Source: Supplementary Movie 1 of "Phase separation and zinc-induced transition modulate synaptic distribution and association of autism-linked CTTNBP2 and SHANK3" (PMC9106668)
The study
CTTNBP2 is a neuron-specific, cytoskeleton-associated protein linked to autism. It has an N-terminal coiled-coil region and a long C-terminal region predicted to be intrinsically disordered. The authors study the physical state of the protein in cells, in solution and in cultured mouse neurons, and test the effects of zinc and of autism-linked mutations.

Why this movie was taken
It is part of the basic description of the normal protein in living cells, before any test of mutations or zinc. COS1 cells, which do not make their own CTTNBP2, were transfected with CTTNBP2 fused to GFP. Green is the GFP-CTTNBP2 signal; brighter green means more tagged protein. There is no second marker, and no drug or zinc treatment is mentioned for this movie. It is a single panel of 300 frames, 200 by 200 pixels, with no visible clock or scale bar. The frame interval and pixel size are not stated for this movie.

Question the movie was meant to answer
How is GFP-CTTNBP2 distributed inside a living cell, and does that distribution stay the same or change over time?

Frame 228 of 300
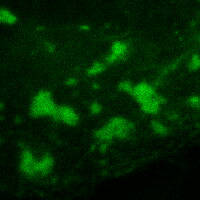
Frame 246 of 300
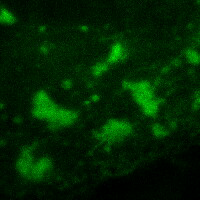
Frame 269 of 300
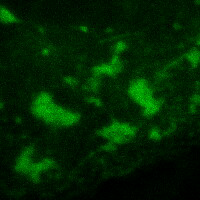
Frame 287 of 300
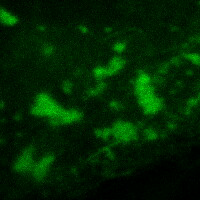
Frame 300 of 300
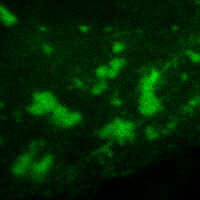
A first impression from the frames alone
The larger head appears to empty through the neck into the smaller side. Seen: at frame 246 the head is the larger, brighter member. By 257 the neck is continuous, by 265-269 the waist is swollen and the head is a small lobe on a stalk, and by 274 the head is a separate small body. Established: in two connected passive drops with the same surface tension, Laplace pressure drives flow from the more curved, smaller drop into the larger. Inference: the apparent flow runs the other way, so pulling or wetting along a fibre, active flow or unequal material properties may outweigh surface tension. Alternatively, most of the head slid along the link and left a remnant, or a tilt in depth changed the apparent sizes.

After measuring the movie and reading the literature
Big lobe shifts sideways onto its smaller neighbour
Once in one living cell, about a third to a half of the material in a linked pair of protein clumps shifted in about five seconds from the larger side towards the smaller, sliding mostly beside the thin bridge; what drove it was not tested.

CTTNBP2 binds microtubules and, when overexpressed in COS1 cells, gathers into irregular clumps. The question was whether a large clump empties through a thin neck into a smaller neighbour, against what two free drops would do. What drives the event cannot be tested here: there is no filament or membrane marker, no inhibitor and no depth series. It is one event in one pair in one cell.

A fast shift of material is real. The upper-right part of the pair held about 67-76% of the signal for over 250 frames, then lost 0.26 of the total in six frames; the next largest change in this pair was 0.11. Loss and gain agree within about 9% and the total wanders by up to 7%. There is no splice, repeat or drift. It takes about frames 258-265, roughly 5 s on the time scale of Fig. 1c, much shorter than first described.

The title needs correcting twice. First, the route: the dark lower-right flank of the neck gains 7.9k units, the neck core 2.2k and the opposite flank none, although these boxes and the waist boxes hold only about 61% of the mapped gain. In single frames the dim base of the head swings across as a sheet and joins the waist side-on. Second, the size reversal depends on where one cuts. Following the necks, the head goes from 73% to a 19% remnant; with one fixed oblique cut the sides end nearly equal. The base changed partners and the apex was left behind.

Traction or wetting along unseen structures remains the likeliest cause, by inference. The pair's centre of signal jumps 8-9 px, and the paper places these condensates along microtubules. Against a firm claim, the outline barely changes during the transfer and is slightly more compact; it lengthens only later. Surface tension filling the notch is therefore not excluded, nor is a swing in depth, nor local flow.

Nor is the size of the shift special. Movie 2 has equally large, balanced redistributions, though those include whole-body movement, and my automatic search for reversals was not specific enough to count them. Purified protein in Movie 3 only coalesces.

The paper reports constant shape change, fusion and fission in this movie but does not show or quantify this event. Deformation of granules by microtubules is known. This is one measured example of a known kind. Z-stacks with a microtubule marker and photoactivation of one lobe, with and without nocodazole, would decide it.

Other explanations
1. Passive capillary filling of the notch between base and waist, with the apex stalk thinning. For: only the concave lower-right side fills, and compactness does not fall during the transfer. The two-round-drop Laplace rule does not fit a triangular body. Against: the apex then parts and the outline ends longer. Movie 3 coalesces without such splitting, but under different conditions. About 18%.

2. Tilt, or two overlapping bodies swinging in depth. For: a dim sheet passes beside or behind a bright core. Against: total signal is roughly steady. Not excluded without z-stacks. About 12%; overlaps with the main reading.

3. Emptying through the neck, as titled. For: neck core gains 2.2k. Against: the flank gains 7.9k and fills from the head side. About 7%.

4. Drift, bleaching, splice: excluded.

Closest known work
Nearest: PMC9106668 (source, opened): fusion, fission and shape change of these same condensates. New here: only the signal budget, route and timing of one event.

PMC9106579 (opened): microtubule adhesion can deform stress granules. Differs: stress granules, fixed-cell averages, no transfer.

PMC7779554 (review, opened): cytoskeleton and motors affect granule fusion; ER contacts mark P-body and stress-granule fission. Differs: other condensates.

PMC13308056 (opened): condensates wet microtubules and form capillary bridges in vitro. Differs: no transfer between linked bodies.

PMC13643503 (search result only, not opened): reverse Ostwald ripening; an exchange process, not bulk sliding.

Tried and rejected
Drift, repeats and bleaching as causes. Outline length as a test against surface tension: no support during the transfer, so my earlier use of it is withdrawn. Automatic neck-cut flip counter: rejected, not specific; it dates this pair's flip at 269 and also flags 198. Neck-cut budget after frame 261: unstable because the neck moves. Optical flow used for direction only. Motor-granule searches gave no direct match.

